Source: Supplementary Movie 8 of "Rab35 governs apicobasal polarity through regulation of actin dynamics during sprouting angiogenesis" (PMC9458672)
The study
The authors examine what Rab35, a membrane-trafficking GTPase, does in human umbilical vein endothelial cells (HUVECs), using sprouting assays, knockdowns, live imaging and zebrafish. Part of the work looks at Rab35 and the actin cytoskeleton.

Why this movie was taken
It is a live drug-treatment experiment, described as a control, on a cell in flat (2D) culture. The cell expresses GFP-Rab35 (shown green) and mCherry-Arp2 (shown red; Arp2 is part of the Arp2/3 complex, which makes branched actin); overlap looks yellow to orange. Colours are inferred from the tag names. It is filmed before and after adding CK-666, an Arp2/3 inhibitor (methods: 1 µM); a '+CK-666' label is printed in the last frame. Single panel, spinning-disk confocal. The printed clock runs from 0 to 355 s over 72 frames, about 5 s apart. The methods give 1 min of baseline and 2 min of treatment, shorter than this clock, so the time of drug addition should be read from the label. No scale is given.

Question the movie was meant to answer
Does the distribution of Arp2 and of Rab35 in the cell change when Arp2/3 is inhibited, and if so how, where and when?

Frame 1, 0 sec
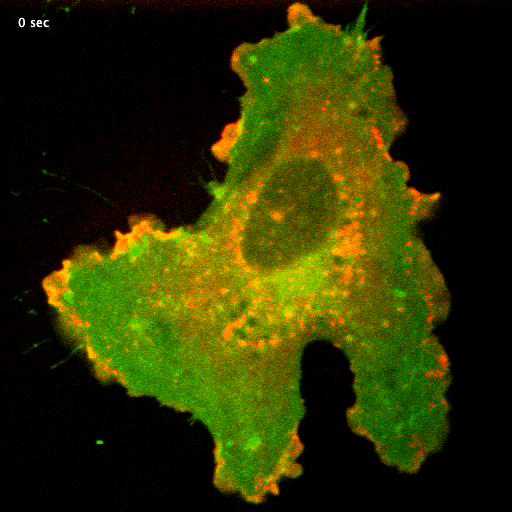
A single endothelial cell is spread on a flat surface, its edge pushed outward by branched actin. Arp2/3, switched on by WAVE downstream of Rac, nucleates new filaments on the sides of old ones, and the growing network drives lamellipodia and ruffles. Rab35 cycles between GTP-bound, membrane-attached and GDP-bound, extractable states. In other cells it acts at the plasma membrane and in endocytic recycling, and influences actin. CK-666 holds Arp2/3 inactive, so it tests whether Arp2's place at the edge, and Rab35's, depends on continued branching.

The cell appears to be in its untreated baseline. Arp2 is concentrated in scalloped, discontinuous rims at the tips and sides of its broad arms, as expected of active lamellipodia and ruffles, though one frame cannot show them moving. Smoother edge stretches, such as the concave margin between arms, carry much less. Arp2 also marks many puncta around the nucleus, probably endosomes, where WASH recruits Arp2/3 in other cells. Rab35 is spread through the cell body, with a juxtanuclear haze, a few bright patches and thin spikes poor in Arp2, probably filopodia or retraction fibres. Rab35 is bright alongside Arp2 in the rims of the left arm, where folded membrane could raise both signals without binding. It is barely enriched in the Arp2-rich rims along the outer right side, so the two do not match everywhere even before treatment.

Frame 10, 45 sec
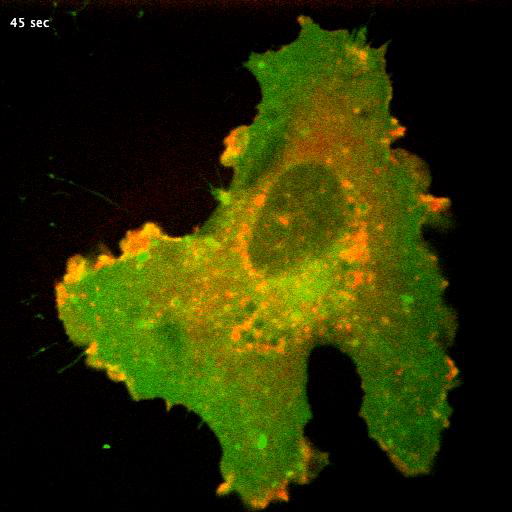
The cell keeps remodelling its edge with no CK-666 label showing, so I read this as baseline turnover, and it confirms that the Arp2 rims are active. Protrusion and retraction run side by side. On the upper arm, the rounded Arp2-rich lobes shrink over about 20–30 s, leaving concave margins strung between pointed corners. Probably branching faltered there and contraction pulled the membrane back to remaining adhesions. The inner side of the right-hand leg also loses lobes and smooths. Meanwhile the left arm spreads a thin veil along its outer side, and its strong Arp2 clusters gather into rounder lobes, probably ruffles folding up.

Arp2 therefore leaves retracting edges and persists at ruffling ones even without a visible drug cue, so a local loss later would not by itself prove inhibition. Rab35 goes with the lobes, which fits recruitment or simply lost membrane. The perinuclear Arp2 puncta and juxtanuclear Rab35 haze persist, so turnover is mainly peripheral.

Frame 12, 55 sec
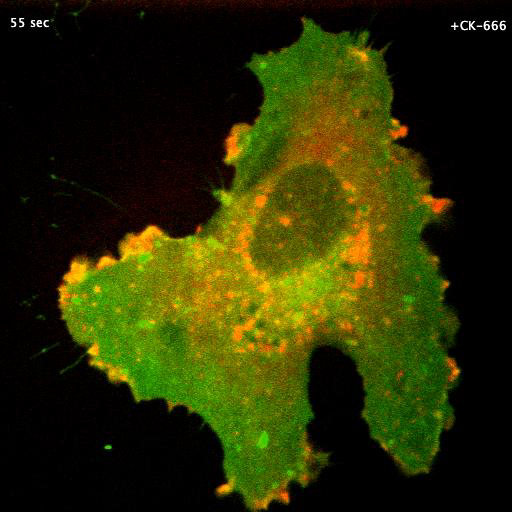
The cell still behaves as in baseline as the CK-666 label comes on, present at 55 s but absent at 50 s. The label marks the treatment step, but nothing in the cell yet shows that drug has reached it: the edge moves about as much as in earlier steps and Arp2 still fills the large lobes along the left arm, the side ruffles and the perinuclear puncta. Rab35 keeps its juxtanuclear haze, bright patches and overlap with Arp2 in the left-arm lobes.

The small differences are local: the Arp2 spot at the apex of the upper arm fades, and the ruffle on the inner side of the middle leg thins. Both resemble the earlier turnover, so I would not credit the drug.

Some lag would be expected once the drug arrives. In biochemical work CK-666 blocks activation without stopping Arp2/3 from binding filaments or a WASP-family activator (PMC11316031). Arp2 should therefore leave mainly as old network disassembles without replacement. The stated 1 µM is far below the 100 µM usually used on cells and below reported half-inhibitory values of 4–17 µM for purified complex (PMC11316031), so inhibition may be partial.

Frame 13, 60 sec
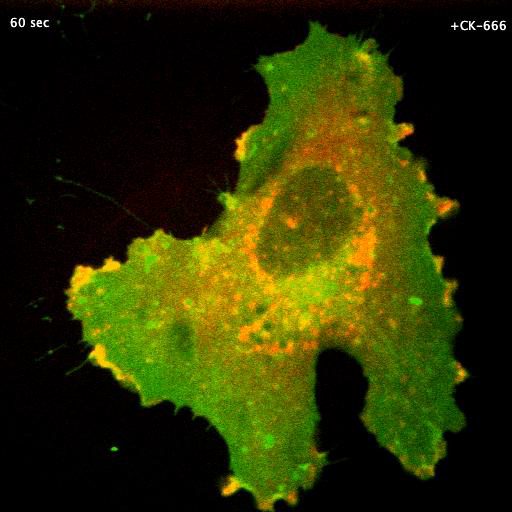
The cell changes far more in this printed 5 s than in any baseline step, so part of the treatment time was probably not recorded. The whole field shifts by about eight frames' worth of drift, and roughly three times the usual edge area is gained and lost. Refocusing or moving the dish could also contribute, since both signals brighten by nearly a tenth in the cell interior. The true drug exposure is therefore unknown, and the suddenness should not be read as a rate.

Arp2 leaves one part of the edge while staying or building elsewhere. The broad lobe on the inner shoulder of the left arm gives up most of its Arp2, yet its outline barely retreats and Rab35 still fills it. Probably a ruffle flattened as its branched network came apart, leaving a thin sheet. This weakens my earlier idea that Rab35 simply goes with the lobes: here it stays with the membrane after Arp2 leaves. The ruffle on the upper arm shrinks to a narrow rim, and the thin veil on the outer side of the left arm pulls back.

Arp2 nevertheless remains strong in the left arm's tip lobes and lower margin, with small new foci along the outer right edge. The perinuclear puncta persist. Inhibition beginning unevenly and ordinary turnover both still fit.

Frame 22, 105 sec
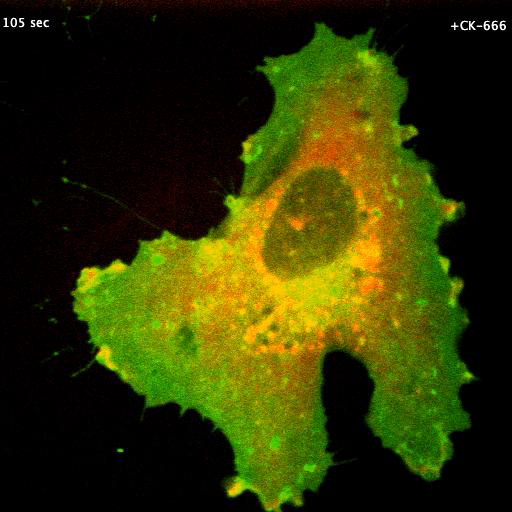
The cell's edge has stopped working as a protrusive machine, and Arp2 now drains from most of it, as expected if CK-666 blocks new branching while old branched networks turn over. Since 60 s the edge gains and loses only about a quarter of the area it did in baseline, although many ruffles still held strong Arp2 then. Motion therefore fails before the old network has gone. The Arp2 decline is gradual: relative to the neighbouring cytoplasm, the rim signal decays with a time constant of about 36 s. Ruffles on the upper arm, outer right side and left arm stay Arp2-rich through about 80 s, then shrink and dim, leaving foci at the left tip, the lower margin and the middle leg. The breadth of this loss goes beyond baseline turnover. Diffuse Arp2 rises by about a sixth in the cell interior, and the perinuclear puncta stand out less. Released complex probably joins the soluble pool, though Rab35 rises there about half as much, so a focus change may add.

Rab35 remains in the lobes and brightens somewhat at those on the outer right side and middle leg, so its membrane association does not require local Arp2 enrichment on this timescale. A few small Rab35-rich spots also appear beside the nucleus, possibly endocytic carriers, while the bright patch on the right side fades.

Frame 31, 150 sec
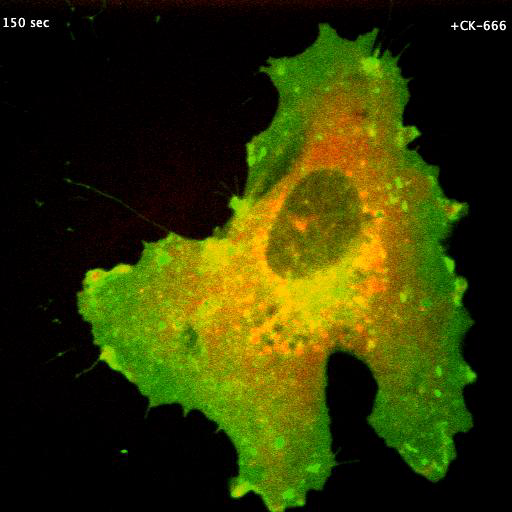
The cell stays edge-quiet, and what little protrusion was left keeps waning, to about a tenth of baseline, while slow retraction continues. The last Arp2-rich sites run down and nothing replaces them. Between 105 and 150 s, the foci on the outer right side, the middle leg, the left arm's lower margin and the left tip lose Arp2; the tip, lower margin and middle leg keep fading remnants. Most of the spiky outline hardly moves, whereas in baseline lobes came and went within 20–30 s. That fits stalled branching, with adhesions and remaining unbranched actin probably holding the shape.

Perinuclear Arp2 puncta remain and interior Arp2 stays level over this interval, so bleaching cannot explain the rim loss. CK-666 leaves Arp2/3 able to bind a WASP-family activator in biochemical work (PMC11316031), so Arp2/3 could stay on endosomal WASH, or turn over more slowly there.

Rab35 does not merely persist: it brightens at edge lobes on the outer right side and right leg as their Arp2 goes, perhaps because slack membrane folds or thickens there. Its spots beside the upper right of the nucleus sharpen into a small cluster, and new patches appear in the right leg. They could be endosomes, but drug causation is unproven.

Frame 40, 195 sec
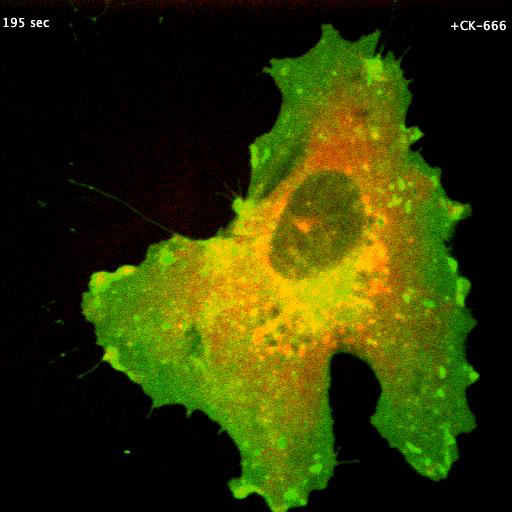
The cell stays unable to protrude through more than two minutes of drug. Allowing for slight stage drift, most of its outline hardly moves and no lobe extends. Retraction has not quite stopped, however: a pointed corner on the left arm's upper margin rounds off, and the front of the left tip lobe begins to creep inward. Arp2 keeps declining slowly where it lingered. The core at the left tip shrinks, the focus on the middle leg fades, and the outer right side becomes more purely Rab35. Some Arp2 remains along the left arm's lower margin and in perinuclear puncta, so clearance is incomplete, as slow network turnover or partial inhibition would give.

Rab35 keeps brightening at the outer right edge lobes, and its internal patches become more prominent: the cluster beside the nucleus enlarges, short elongated patches sharpen in the right side and leg, and a patch near the end of the upper arm slowly spreads. These could be tubular recycling endosomes that fission less readily without branched actin, since impaired endosomal branched actin can give exaggerated tubules in other cells (PMC8047104). They could also be folded surface membrane, so my endosome reading remains tentative.

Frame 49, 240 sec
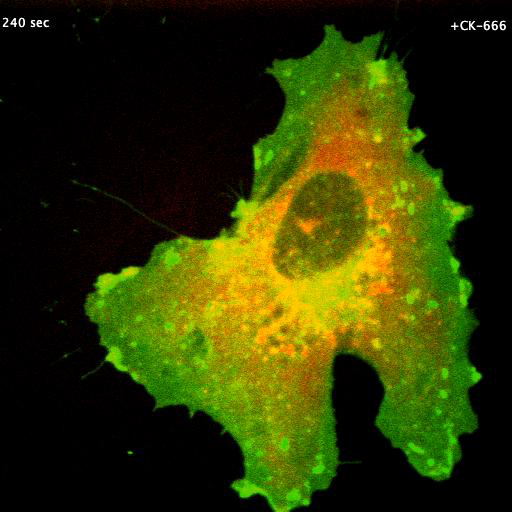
The cell remains unable to protrude about three minutes after the drug label appeared, and its edge is now losing its last Arp2 stores. The cores of the left tip lobes fade gradually, the outer one dropping by about 220 s while the inner one holds longer, and the remnant on the left arm's lower margin becomes mostly Rab35. These were the slowest sites to clear, so they probably held the densest or most slowly disassembling branched network. Most of the outline holds, but the outer left tip lobe draws back slowly as its Arp2 goes, probably under contraction no longer opposed by branched actin. Rab35 stays bright in the lobes, and on the outer right side it is still rising. That again separates Rab35's place at the edge from local Arp2 enrichment.

Arp2 puncta persist around the nucleus, clustered about small dark spaces that may be vacuoles, so the loss stays selective for the periphery.

The Rab35 cluster beside the nucleus persists without growing, and several of its members look rounder. Patches in the right leg change little, while the patch in the upper arm keeps spreading slowly. General progressive endosome tubulation therefore gains no support.

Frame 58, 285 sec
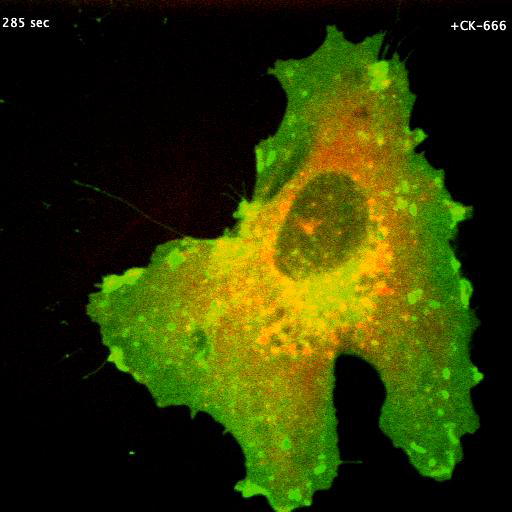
The cell still cannot protrude nearly four minutes after the drug label appeared, and its slowest-clearing edge site loses most of its distinct Arp2. The remnant in the left tip lobes fades gradually, still clear at about 270 s and faint by 285 s, while Rab35 continues to fill them. The outer lobe does not hold its place: its front has crept inward by about a tenth of a nuclear length since 150 s, and from about 270 s short Rab35-bearing spikes stand out along it. They may be retraction fibres left on the surface as the lobe withdraws. Elsewhere the outline nearly holds and no new Arp2 rim forms, so there is no sign of recovered branching. Adhesions and unbranched actin probably support it.

Arp2 puncta persist around the nucleus and the small dark spaces below it, but their balance shifts slightly toward Rab35, and diffuse Arp2 weakens by a few per cent. Gradual mCherry bleaching could explain both, so I would not infer late endosomal release.

Rab35's internal patches last but do not multiply. The elongated patches in the right leg remain short, and only the upper-arm patch is still spreading slightly. My drug-induced tubulation idea therefore gains no support.

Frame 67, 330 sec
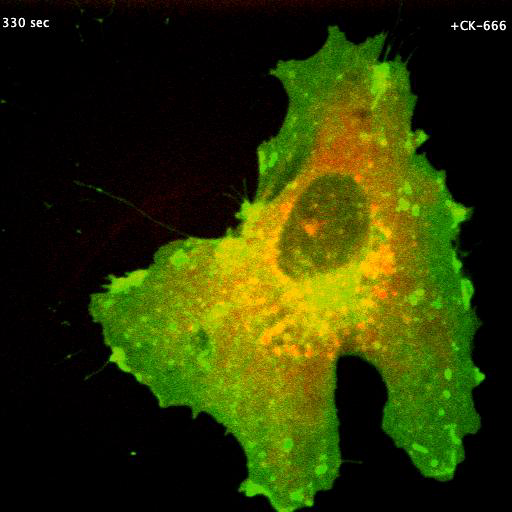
The cell remains without protrusion about four and a half minutes after the drug label appeared. Most of its outline holds apart from slight drift, and no Arp2 rim returns, so branching at the edge shows no recovery while Rab35 still fills the edge lobes.

The membrane is not frozen, however. The lobe at the left tip becomes more ragged, with short Rab35-bearing, Arp2-poor spikes. Their tips do not advance while the lobe behind them draws back, which favours retraction fibres over growing filopodia, although losing Arp2/3 does favour filopodia in fibroblasts (PMC7882613). The Rab35 patch in the upper arm, which has spread slowly since early in the treatment, enlarges by about a fifth and draws out into a streak toward the nucleus, probably a folded ruffle relaxing or a membrane tubule. One such patch does not revive general endosome tubulation.

Perinuclear Arp2 puncta rearrange, bunching beside the nucleus and lining up below it. Internal organelles therefore still move and keep Arp2 after the edge has lost it, though retained Arp2 need not be active.

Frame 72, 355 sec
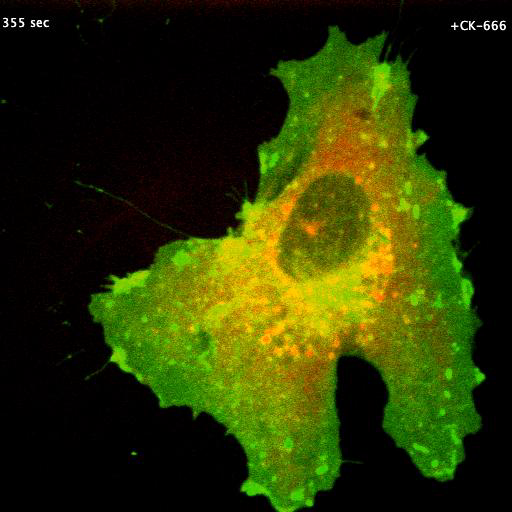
The cell ends the movie without recovering protrusion, five minutes after the drug label appeared: most of its outline holds, no Arp2 rim rebuilds, and Rab35 still fills the edge lobes. The ragged spikes at the left tip and the Rab35 streak in the upper arm persist without clear further growth.

The internal organelles show the clearest rearrangement. Below the nucleus, the bunched Arp2 structures loosen by about 345 s into more separate round puncta, while the small dark spaces among them become less distinct. Organelle movement, probably along microtubules, would explain this, though separation of touching endosomes or a slight focus shift is also possible. Arp2 stays on these puncta.

Overall, protrusion drops sharply by 60 s, Arp2 drains from most of the edge over the next minute or so, and the slowest lobes take almost four minutes. Rab35 stays at the edge and brightens at several lobes, so it does not appear to need local Arp2 enrichment there. The only clear sustained retreat is at the left tip, about an eighth of a nuclear length. Late bleaching is mild, since interior Arp2 ends well above its baseline level. One cell without washout, and a probable gap in the recording at drug addition, still limit the timing and cause.

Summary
Arp2/3 builds the branched actin that pushes lamellipodia and ruffles outward, while Rab35 cycles on and off membranes. At 0 s Arp2 lines scalloped rims at the ends and sides of the cell's arms and marks perinuclear puncta. By 45 s some lobes had shrunk while others spread or folded, showing normal edge turnover before the CK-666 label appears at 55 s. At 60 s, after a jump that probably hides unrecorded time, Arp2 has left one left-arm lobe but remains strong in others. Edge motion falls to about a quarter of baseline from then on, before most Arp2 has gone. Rim Arp2 then decays with a time constant of about 36 s, is lost from most of the edge by 105 s, and fades from the slowest left-tip lobes by about 285 s. This order fits blocked new branching while old networks disassemble at different rates. Protrusion nearly vanishes by 150 s, while slow retraction continues, chiefly at the left tip. Rab35 stays in edge lobes and brightens in several, and its internal patches become more prominent. No Arp2 rim returns by 355 s.

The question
The movie answers partly. Arp2's distribution clearly changes: its edge enrichment falls unevenly at 60 s, broadly by 105 s and almost completely by 285 s, while interior Arp2 rises and perinuclear puncta persist (compare 0, 60, 105, 150, 285 and 355 s). Bleaching is not the main cause, because interior Arp2 rises as rim Arp2 falls and drops only slightly after about 240 s. In a companion cell filmed with Arp2 and Rab35 but no CK-666 (Movie 10, with a different treatment), the edge kept moving throughout and some Arp2-rich edge remained. Rab35 is not lost from the edge: it fills lobes after Arp2 leaves and brightens at outer right and leg lobes, so it does not appear to need local Arp2 enrichment. Folded membrane or a focus change could contribute, and the brightest lobes are near the display limit. Rab35 also changes internally, with a cluster beside the nucleus and right-leg patches by 150 s. Cause and timing are limited by one cell, the jump at 60 s, the lack of a vehicle control or washout, and a stated dose far below usual.

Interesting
First, perinuclear Arp2 puncta outlast the edge pool and still rearrange at 330–355 s. Endosomal activators such as WASH may hold inactive Arp2/3, since CK-666 leaves it able to bind a WASP-family activator in biochemical work (PMC11316031), or exchange may be slower there. The persistence is clear, the cause a guess; FRAP of Arp2 with WASH and endosome markers, with and without drug, would test it.

Second, Rab35 patches appear or sharpen beside the nucleus and in the right leg after CK-666, levelling off by about 240 s, while one in the upper arm keeps spreading and streaks out by 330 s. They could be recycling endosomes that fission poorly or folded surface membrane. I am confident of the change and unsure of its cause. A surface dye, transferrin uptake and the inactive analogue CK-689 would separate these.

Third, the edge stalls rather than collapsing, and motion fails before Arp2 has gone. Only the left tip clearly withdraws, leaving Rab35-bearing spikes from about 270 s whose tips do not advance, so retraction fibres are likelier than formin-built filopodia. The stall is clear; spike identity is probable, not proven. Paxillin and fascin imaging, formin inhibition and washout would help.

